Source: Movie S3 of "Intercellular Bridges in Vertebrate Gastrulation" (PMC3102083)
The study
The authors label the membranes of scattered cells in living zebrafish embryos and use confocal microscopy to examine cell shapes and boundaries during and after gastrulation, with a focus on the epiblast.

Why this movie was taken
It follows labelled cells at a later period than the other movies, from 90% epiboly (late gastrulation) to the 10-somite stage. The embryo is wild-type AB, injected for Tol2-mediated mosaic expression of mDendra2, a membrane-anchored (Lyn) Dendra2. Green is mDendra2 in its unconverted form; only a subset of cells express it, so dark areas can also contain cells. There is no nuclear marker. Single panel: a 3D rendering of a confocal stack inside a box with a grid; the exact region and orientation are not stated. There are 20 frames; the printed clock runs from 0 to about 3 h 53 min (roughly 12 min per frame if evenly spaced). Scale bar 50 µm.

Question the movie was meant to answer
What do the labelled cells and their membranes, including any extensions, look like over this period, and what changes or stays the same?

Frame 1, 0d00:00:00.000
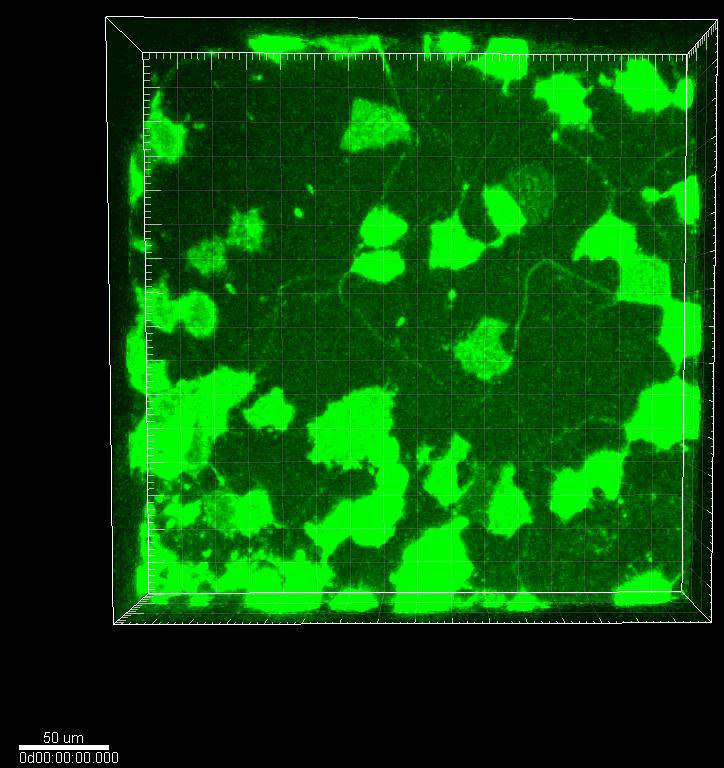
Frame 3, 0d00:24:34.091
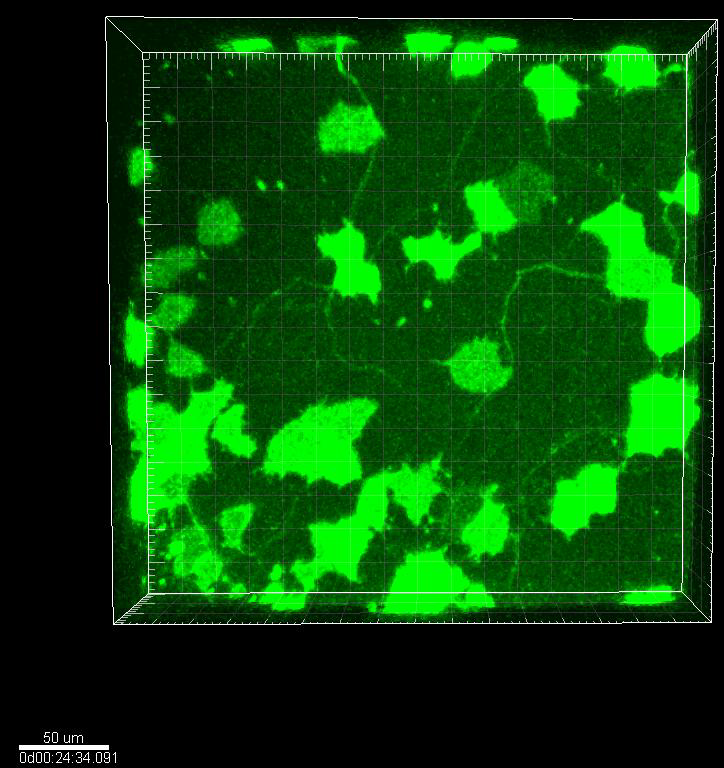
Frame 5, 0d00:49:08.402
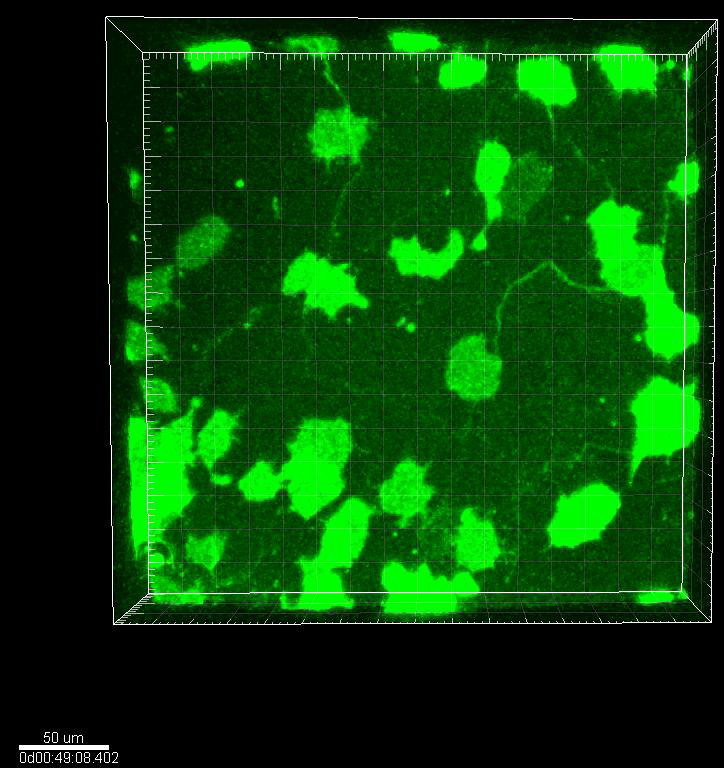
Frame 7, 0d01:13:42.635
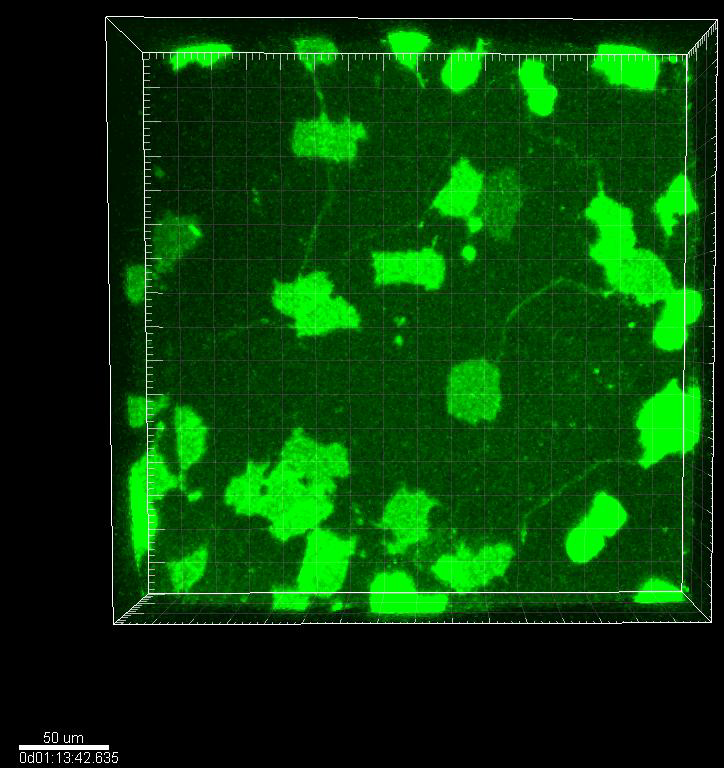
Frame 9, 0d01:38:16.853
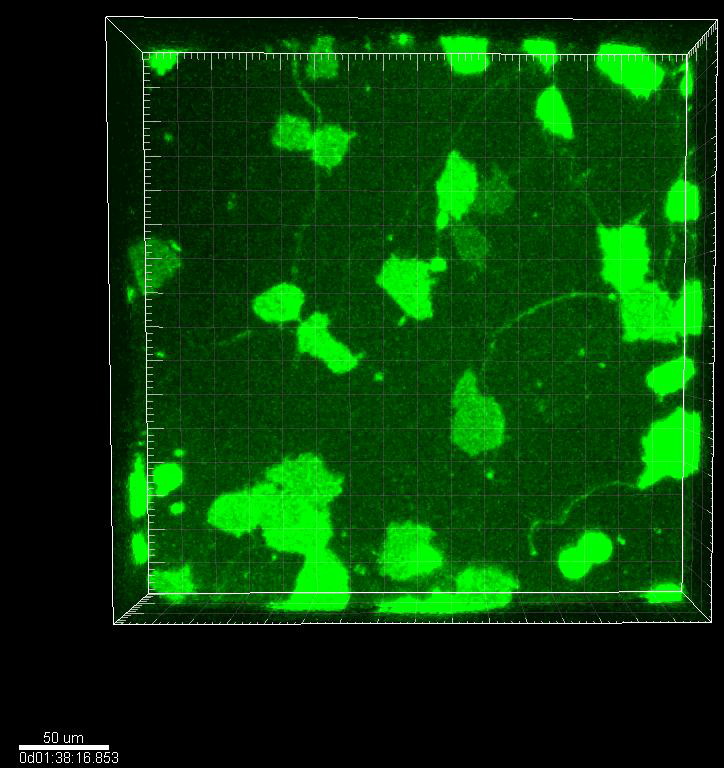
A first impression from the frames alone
Several threads meet at the same cells, suggesting a chain of linked cells rather than isolated pairs. Seen: the intermediate-brightness cell carries one thread up to the top edge and another down to the facing pair/cluster. A further faint thread runs from beside the cluster toward the left edge and can be followed in most frames until about frame 13. In frames 1-4 one more faint thread curves away below the pair. The notes treat the threads mostly one at a time. Inference: if threads are retained cytokinetic bridges, a cell that keeps a bridge through a later division and also keeps a new bridge would build a branched chain of relatives, like a small germline-type cyst inside a somatic sheet. Projection could make unrelated threads at different depths seem to converge.

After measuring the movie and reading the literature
Apparent chain of bridged cells may be overlap
Thin membrane threads in a zebrafish embryo seem to meet at the same cells, but for the one cell that could be tested they look somewhat more like a single long thread passing over or under it than two links of a chain, and this movie cannot settle it.

The decisive tests, depth, lineage and dye transfer, cannot be run on a rendered projection. What follows is inference, and for geometry it rests on one cell.

Epiblast cells here carry long, thin membrane threads, which the source paper shows to be bridges left over from division. The first reader saw several meeting at the same cells and asked whether they form chains of relatives.

The threads are real. One comes from the top edge to a dim cell, another leaves it toward a facing pair, and faint ones run left and, early on, lower right.

Whether they end on the dim cell is doubtful. A bright line joins the two contacts inside the cell in 4 of 7 frames; it is absent in 2 and unreadable in 1. Over frames 1 to 8 both contacts slide across the cell in the same direction by about 14 µm, which anchored roots on opposite sides would not easily do unless the cell rolled. By frame 12 the upper thread stops about 14 µm short of the cell, as it would also do after breaking. Movie S2 shows how a pass-by misleads: a thread visibly crosses a dim cell, and soon that cell appears to have a thread on each side.

Several measurements go the other way. Beside the cell the upper thread is brighter than the lower in 7 of 8 frames, and the thread bends there. The ridge test found the visible S2 crossing in one frame but not clearly in a later one, and gave one positive in three frames on a cell presumed to be rooted. Sliding had no control cell. I therefore put one thread passing a bystander at only about 55%, and a true chain at about 20%. Junctions at the facing pair are saturated and cannot be judged.

Chains remain possible. In Movie S4 one cell divides with its old bridge intact while a new tether joins its daughters, and single cells in S2 and S5 have long threads on two sides. The paper shows these but speaks of pairs and never counts bridges per cell. Arrays of bridged cells are published for rab25-mutant surface layer, and joined cells for Kupffer's vesicle.

Verdict: threads confirmed; convergence at the one testable cell more likely projection than not; chain undecided; no germline-type cyst shown. Raw z-stacks would settle the geometry and a nuclear lineage the kinship.

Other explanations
1. True chain of at least three bridged cells, about 20%. FOR: upper thread brighter than lower beside the cell in 7 of 8 frames; bend at the cell; S4, 1 of 1 division, keeps the old bridge while a new tether joins the daughters; S2 middle cell has threads on two sides with no ridge in 2 of 3 frames; a bright S5 cell has long threads on two sides. AGAINST: co-sliding, ridge in 4 of 7 frames, late gap. Kinship and continuity untested.
2. A bridge snagged on or adhering to a bystander, no membrane continuity, about 17%. FOR: the bend stays near the cell. AGAINST: contacts slide relative to it.
3. Unrelated threads ending near the cell by chance, about 8%. FOR: brightness difference. AGAINST: shared shift, r = 0.92, though mostly shared trend.
At the facing pair the left and lower-right threads form a V with its apex at the pair in frames 1-3, which could be one deflected thread; saturation prevents a test, so no verdict.
Noise or grid artefact is excluded by persistence and contrast.

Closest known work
NEAREST, opened: PMC3102083 (source). Same: these bridges, this movie, persistence through mitosis. Left as new: only the question whether one wild-type cell carries several bridges in a chain, which is not established here.
PMC8034978 (passages opened): zebrafish surface layer; wild-type bridges last about 26 min, rab25 mutants form arrays of cells joined by cytokinetic bridges. Same: several cells linked by retained bridges. Differs: mutant, surface layer, linked to failed abscission and multipolar divisions.
PMC7062744 (passages opened): Kupffer's vesicle cells stay joined by cytokinetic bridges at a rosette centre. Differs: close-packed, transient.
PMC6997949 (passages opened): review classing the source's structures as intercellular bridges and/or TNTs; no chain in the passages read.
Not opened, search opening only: PMC9669650 (germline incomplete cytokinesis), PMC12259129 (ring canals in Drosophila fat body).
Eight searches of open papers returned no bridge chain in wild-type zebrafish epiblast; this is weak evidence of absence.

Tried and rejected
Brightness step as proof of two threads: not accepted, because the upper thread itself varies two- to four-fold along its length, but it stays counted against the pass-by reading. Ridge test: no result for S2 frames 2 and 4 bystander (segmentation cut the cell, no null chords), 0.06 for S2 frame 6, a positive of 0.03 in one frame of the S2 middle cell; thresholds 90 and 100 found no cell. Chord end points were placed by hand. Contact tracking: frame 10 bottom contact weak (z 1.4), not used; frame 5 bottom also weak (z 2.4) but used. Row scans pick up neighbouring cells in some rows; only rows free of cell pixels were used for gaps. One script failed midway and was rerun.

